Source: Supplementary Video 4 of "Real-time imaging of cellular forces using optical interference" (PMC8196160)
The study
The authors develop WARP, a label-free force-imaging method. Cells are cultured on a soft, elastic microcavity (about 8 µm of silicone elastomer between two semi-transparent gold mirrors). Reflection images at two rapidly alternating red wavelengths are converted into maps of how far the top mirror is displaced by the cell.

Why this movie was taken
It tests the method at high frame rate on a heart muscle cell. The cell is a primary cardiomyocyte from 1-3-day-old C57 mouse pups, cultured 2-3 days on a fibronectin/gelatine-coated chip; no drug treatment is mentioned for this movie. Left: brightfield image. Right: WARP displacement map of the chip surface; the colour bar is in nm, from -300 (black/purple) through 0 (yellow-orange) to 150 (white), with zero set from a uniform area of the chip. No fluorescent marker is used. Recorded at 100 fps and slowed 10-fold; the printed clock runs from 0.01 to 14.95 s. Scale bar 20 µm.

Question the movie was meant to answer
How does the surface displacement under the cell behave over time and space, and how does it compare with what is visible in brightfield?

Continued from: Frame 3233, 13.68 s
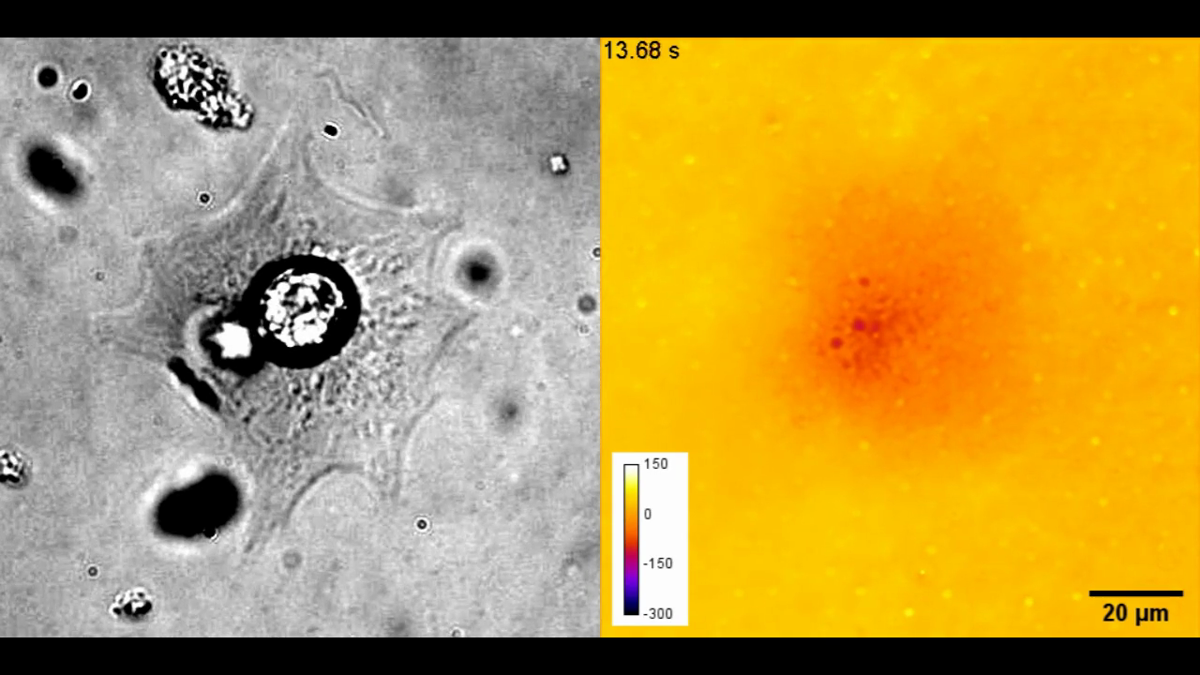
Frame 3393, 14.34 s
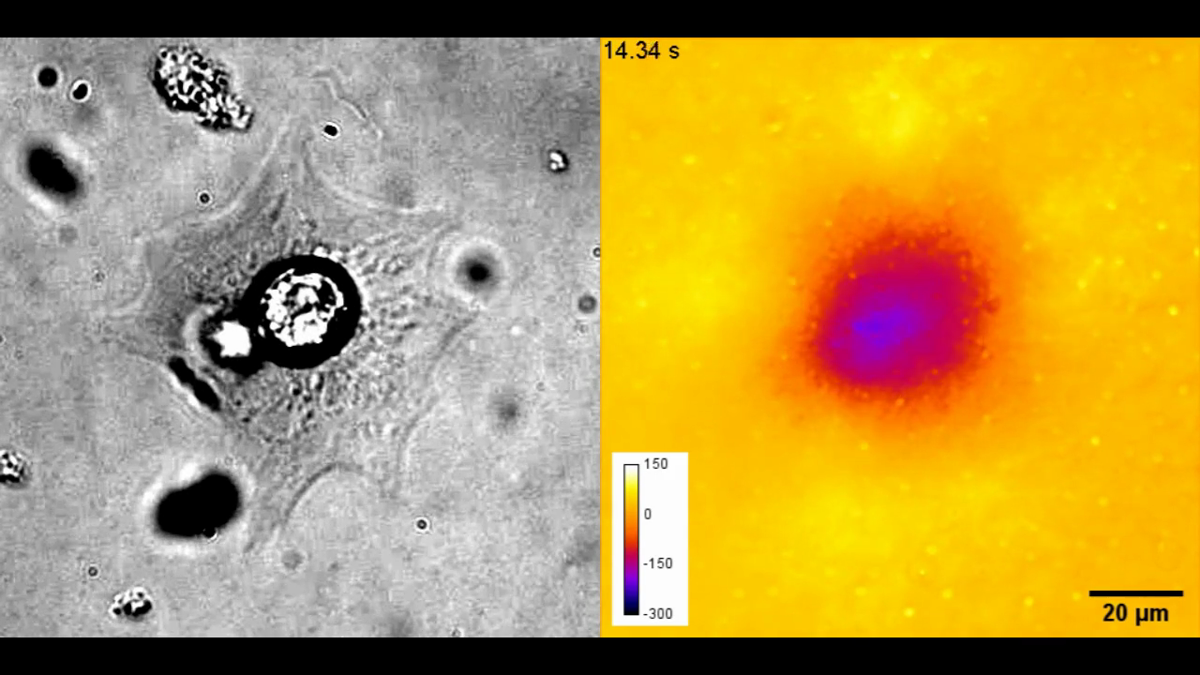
The cardiomyocyte fires its tenth beat at about the predicted time, following a fourth long cycle in a row. Its body holds the resting floor through 14.00 s. At 14.11 s contraction has just begun: the centre has sunk by nearly 20 nm and a ring around it has risen by about 6 nm, because the first myofibril tension already presses the centre down and probably pulls the periphery up. The deepest reading, roughly -130 nm, still lies at the off-centre resting low, since the new dip is small beside the one already there. By 14.24 s the deepest region is near -300 nm and the same corner adhesions lift strongly. The interval is about 1.7 s.

This faint start matches the slight deepening at 9.01 s, supporting its reading as the beginning of the seventh beat.

By 14.34 s the centre has recovered to about -170 nm and the lifts are weak, again a fast release consistent with calcium removal and cross-bridge detachment. The cell margin still barely moves in brightfield.

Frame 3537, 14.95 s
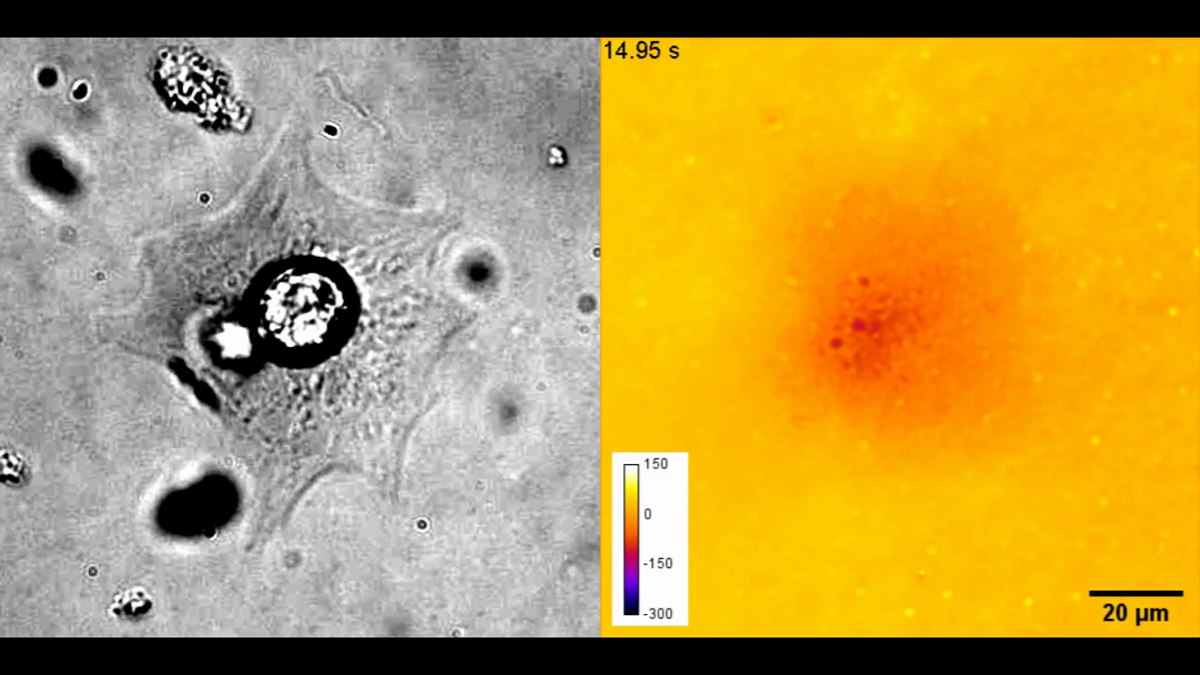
The cardiomyocyte completes its tenth relaxation and ends the recording in diastole. Its body unloads fastest between 14.34 and 14.44 s, when the dip shrinks from about -170 nm to a patchy central residue near -100 nm and the last corner lifts fade. The residue then eases until about 14.75 s and settles at tens of nanometres, the same fast-then-slow recovery as before, probably set by calcium clearance and cross-bridge detachment with a slow cell or chip component.

After ten beats the resting dip and fixed spots look much as they did at the start, so contraction left no visible lasting change in tension or adhesion pattern. Six of the nine intervals were 1.6-1.7 s, one was 1.9 s and two were 1.0-1.1 s, suggesting probably spontaneous firing with occasional early triggers. Peak corner lifts varied by only about 15% among beats and did not simply follow the preceding rest. Each beat lowered the surface under the body and raised it at the corners, while brightfield showed only slight shortening. Less than 1 s after this onset, the next interval remains unknown.

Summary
This isolated neonatal cardiomyocyte contracts repeatedly while corner adhesions anchor it to a soft chip. Known physiology links each beat to an action potential, calcium release and myofibril shortening; this movie shows only the mechanical result. Ten beats began near 0.02, 1.1, 2.8, 4.5, 6.1, 7.1, 9.0, 10.7, 12.4 and 14.1 s. In each, the surface under the body sank to about -300 nm or beyond and peaked about 0.1 s after onset, while patches beside the pointed corners rose about 50-100 nm. Probably, myofibrils pull the corners inward and up, and the body bears the balancing push; bending of the stiff gold mirror under horizontal tension may contribute to the dip [PMC12643016]. The dip halved by about 0.2 s after onset and was 90% gone by about 0.35 s; a residue of a few nanometres faded for over a second. Between beats a dip of tens of nanometres remained, much the same at 0.01, 4.04, 8.00, 11.43 and 14.95 s, consistent with sustained cytoskeletal tension. Two intervals were 1.0-1.1 s, six were 1.6-1.7 s and one was 1.9 s. With no pacing mentioned, firing was probably spontaneous; isolated mouse cardiomyocytes in culture have mean intervals anywhere from about 0.1 to 5 s [PMC8178324].

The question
The movie answers this clearly for timing and pattern, only partly for magnitude. Displacement comes in brief pulses with fast onset, fast release and a slow tail; the kymograph shows all ten. Spatially, a central dip is paired with discrete lifts beside the corners, seen at 0.14, 2.95, 10.82, 12.45 and 14.24 s, and both vanish to the resting pattern between beats (4.04, 8.00, 14.95 s). Brightfield shows a slight contraction in step with every beat: granules and margins move inward by about 0.1-0.2 µm on average and up to about 0.4 µm, easy to miss by eye, so WARP shows each contraction far more distinctly. The scale saturates near -300 nm, hiding the greatest depth, but the corner lifts do not saturate. They vary by about 15%, with the second and eighth beats weakest and the third strongest. Vertical displacement alone does not separate force from the chip's elastic response.

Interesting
1. The early sixth beat may have reset the pacemaker. Beats five to seven span about 2.9 s, short of two usual cycles (about 3.4 s), although the interval after the early beat was the longest, about 1.9 s. Confidence is low to moderate, with one clear case. Test: hours-long recording with voltage and calcium imaging, plus timed single stimuli.

2. The dip added by contraction is centred about 8 µm from the resting low and stays there through the beat, so the lowest point drifts back to the resting low only as contraction fades. Resting and beating tension may therefore come from different structures, perhaps non-muscle cytoskeleton and myofibrils. Confidence is moderate for the offset and low for the cause, because refractile bodies overlie the resting low and could bias the optics. Test: nuclear, actin and sarcomere labelling, in cells free of overlying bodies.

3. Resting indentation returned to a similar floor after short and long intervals, and no waves above about 1 nm crossed the cell between beats, whereas other cardiomyocytes in the same study show resting contractile waves of tens of nanometres. Basal tension here seems steady and independent of beat history. Confidence is moderate for the pattern, low for the cause. Test: compare blebbistatin, calcium chelation and cell removal, which would separate myosin tension, residual calcium activation and chip offset.

